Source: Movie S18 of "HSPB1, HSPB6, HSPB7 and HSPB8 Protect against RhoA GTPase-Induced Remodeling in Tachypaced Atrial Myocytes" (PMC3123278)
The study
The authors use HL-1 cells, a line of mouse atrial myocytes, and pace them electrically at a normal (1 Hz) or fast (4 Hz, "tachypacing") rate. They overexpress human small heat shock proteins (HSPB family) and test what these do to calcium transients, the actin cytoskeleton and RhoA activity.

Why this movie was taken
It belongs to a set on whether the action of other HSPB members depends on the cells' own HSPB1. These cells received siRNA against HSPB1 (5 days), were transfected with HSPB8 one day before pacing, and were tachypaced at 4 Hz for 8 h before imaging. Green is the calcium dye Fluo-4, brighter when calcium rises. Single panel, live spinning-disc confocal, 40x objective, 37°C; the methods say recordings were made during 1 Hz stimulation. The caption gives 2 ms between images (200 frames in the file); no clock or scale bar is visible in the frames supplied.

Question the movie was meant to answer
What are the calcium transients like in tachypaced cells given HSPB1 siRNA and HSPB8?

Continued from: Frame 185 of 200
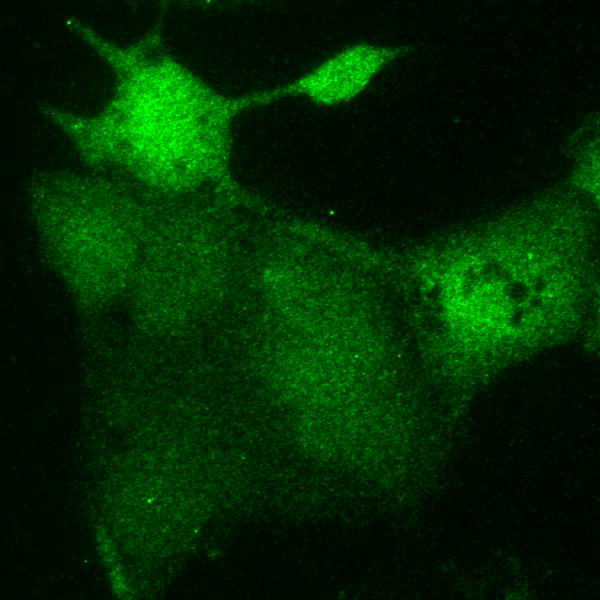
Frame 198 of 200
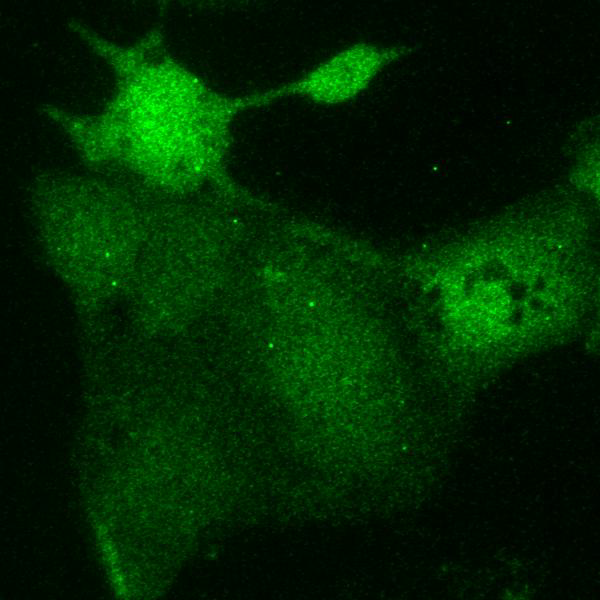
The flat myocytes have rested through the diastole after their sixth release and are just starting a seventh. Fluo-4 in the lower cell and the thin cytoplasm around the central oval stays low through frame 197, with no early release or wave. By frame 198 the lower cell and its thin margin fill in slightly, while the compact and upper-left cells do not brighten, so flicker shared by all cells is a poor explanation. The timing, 30 frames after the sixth onset, and the same small first step in the lower cell at frame 138 both suit the first calcium release of a new beat.

Overall, these cells still make regular, synchronous transients after tachypacing, with six complete releases and no sign of diastolic calcium build-up in the flat cells. The swing varies widely, from more than twofold in thin cytoplasm to about half in the vacuolated cell and a few percent in the compact one. Whether HSPB8 preserved release without HSPB1 needs amplitudes from many cells and matched controls.

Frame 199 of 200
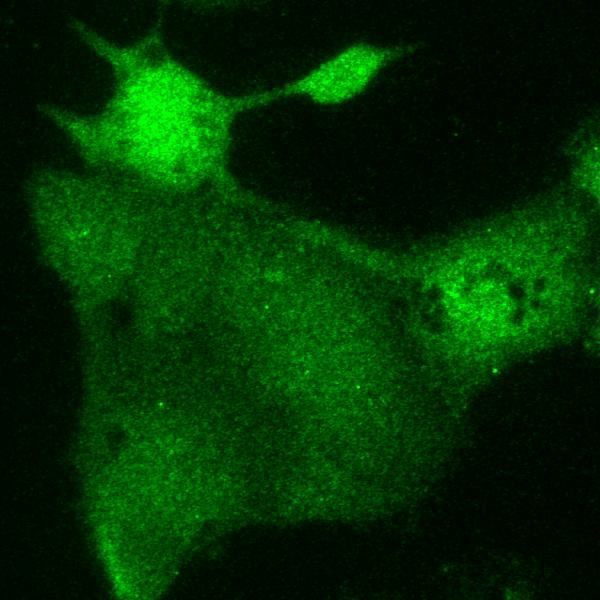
The flat myocytes have now clearly released calcium a seventh time. Between frames 198 and 199, Fluo-4 jumps in the lower, central and upper-left cells together. The thin cytoplasm fills in around the central oval, which stands out less, and the central cell's lower margin emerges from the dark. With no front crossing the cells, a shared action potential triggering ryanodine receptors throughout the cytoplasm remains the best explanation.

The lower cell has made most of its rise in this one frame, about 33 ms if pacing is 1 Hz, whereas the vacuolated cell's outer cytoplasm has only begun to climb, as in earlier beats. The compact cell brightens a little, mostly through the shared flicker. The peak may not yet be reached.

All seven onsets are 30 frames apart to within a fraction of a frame, which is what one release per pacing pulse would give and is steadier than spontaneous beating would be expected to be.

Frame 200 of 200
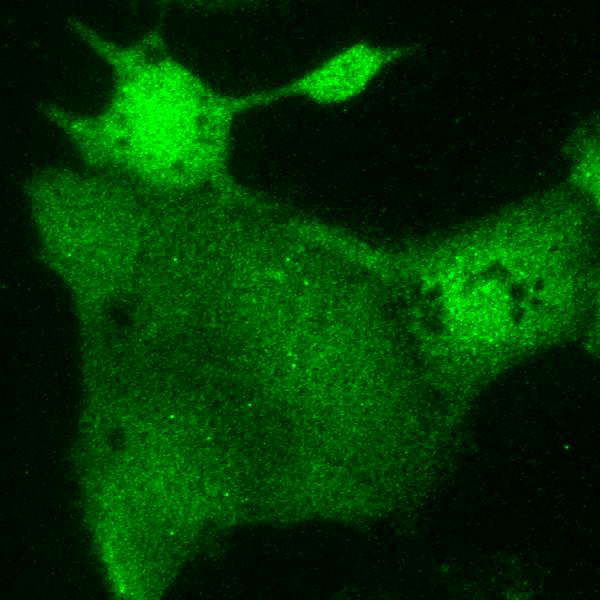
The flat myocytes are near the peak of their seventh calcium transient, and the movie ends before they clear it. Fluo-4 stays high in the lower, central and upper-left cells. The lower cell gains only a little more, so most of its rise had already occurred by frame 199. This fits a brief burst of ryanodine-receptor release that soon slows, leaving SERCA and the sodium-calcium exchanger to take over.

The vacuolated cell's outer cytoplasm is still climbing, reaching about half above its resting level a frame behind the lower cell, as on earlier beats. The compact cell also brightens, but mainly through the flicker shared by all cells.

Tachypaced cells given HSPB1 siRNA and HSPB8 therefore still release calcium regularly and together, with swings that range from more than twofold to a few percent. This shows working excitation–release coupling, but not that HSPB8 protected it; that needs amplitudes compared with unpaced cells and tachypaced cells lacking HSPB8.

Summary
In these HL-1 atrial myocytes, an action potential probably opens L-type channels, and the entering calcium triggers ryanodine receptors. SERCA and the sodium-calcium exchanger then lower cytosolic calcium again. Fluo-4 shows only the calcium change; these molecular steps come from other work.

The cells released calcium seven times, starting at frames 18, 48, 78, 108, 138, 168 and 198. The lower cell rises first, mostly within one frame, and the upper-left and vacuolated cells follow about one frame behind, with no resolvable front. Thin cytoplasm clears in about 15-20 frames, ending in quiet diastole (frames 69 and 133). The seventh transient was cut off before clearing, and frame 1 was part-way down an earlier one.

The 30-frame spacing gives about 33 ms per frame if pacing was 1 Hz, so the movie lasts about 6.6 s. The captioned 2 ms would imply an implausible 17 beats per second. Four other recordings from the set, opened for comparison, have the same spacing, as expected if the stimulator sets it.

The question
The movie answers partly. After tachypacing with HSPB1 siRNA and HSPB8, the cells still produce regular, synchronous transients, best seen by comparing frames 69 and 133 (diastole) with frames 171 and 200 (near peak). Fluo-4 reaches about 2.2 times rest in the lower cell and almost 3 times in the thinnest cytoplasm, but only about 1.5 in the vacuolated cell's cytoplasm, 1.3 in the upper-left cell and 1.05 in the compact one. Beat-to-beat size is steady in the flat cells, with no missed beats, alternation, waves or diastolic rise. A regular four-frame flicker in all cells, probably illumination, hides the small swings by eye.

Across each whole field, the median peak-to-rest ratio was about 1.6 here, against 3 after normal pacing, 1.6 after tachypacing alone, 2.1 with HSPB8 and 1.5 with mock siRNA plus HSPB8. With one field each and cells this variable, these numbers cannot show whether HSPB8 preserved release, or did so without HSPB1. That needs F/F0 from many cells per condition, with HSPB1 knockdown and HSPB8 expression confirmed.

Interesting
Neighbouring cells respond unequally on the same beat. The brightest, compact cell gains only about 5%, suggesting raised resting calcium, weak release, heavy dye loading or uneven HSPB8 expression. Its slender neighbour gains 10-15% per beat, and its baseline also creeps up by about a quarter before easing late in the movie. I am fairly sure of the differences, not their causes. A ratiometric dye, caffeine-induced release and an HSPB8 tag would help.

The central oval and the rounded body near the upper-left cell swing by only about a fifth, and the oval rises about a frame later and falls more slowly than thin cytoplasm. Nuclei in ventricular myocytes lag in this way (PMC6373492), but thick cell bodies, which calcium may reach late from the edge, could too. I am confident of the smaller, slower swing, not of the structure. A nuclear stain, z-stacks and nuclear and cytosolic calcium sensors would separate these.

The cells show no measurable shortening: the vacuoles and the compact cell's outline stay within about a tenth of a pixel, on average, between rest and peak. Weak myofibrils, possibly from tachypacing, or strong adhesion could explain this. Actin and sarcomere staining in unpaced controls, with edge tracking, would test it.

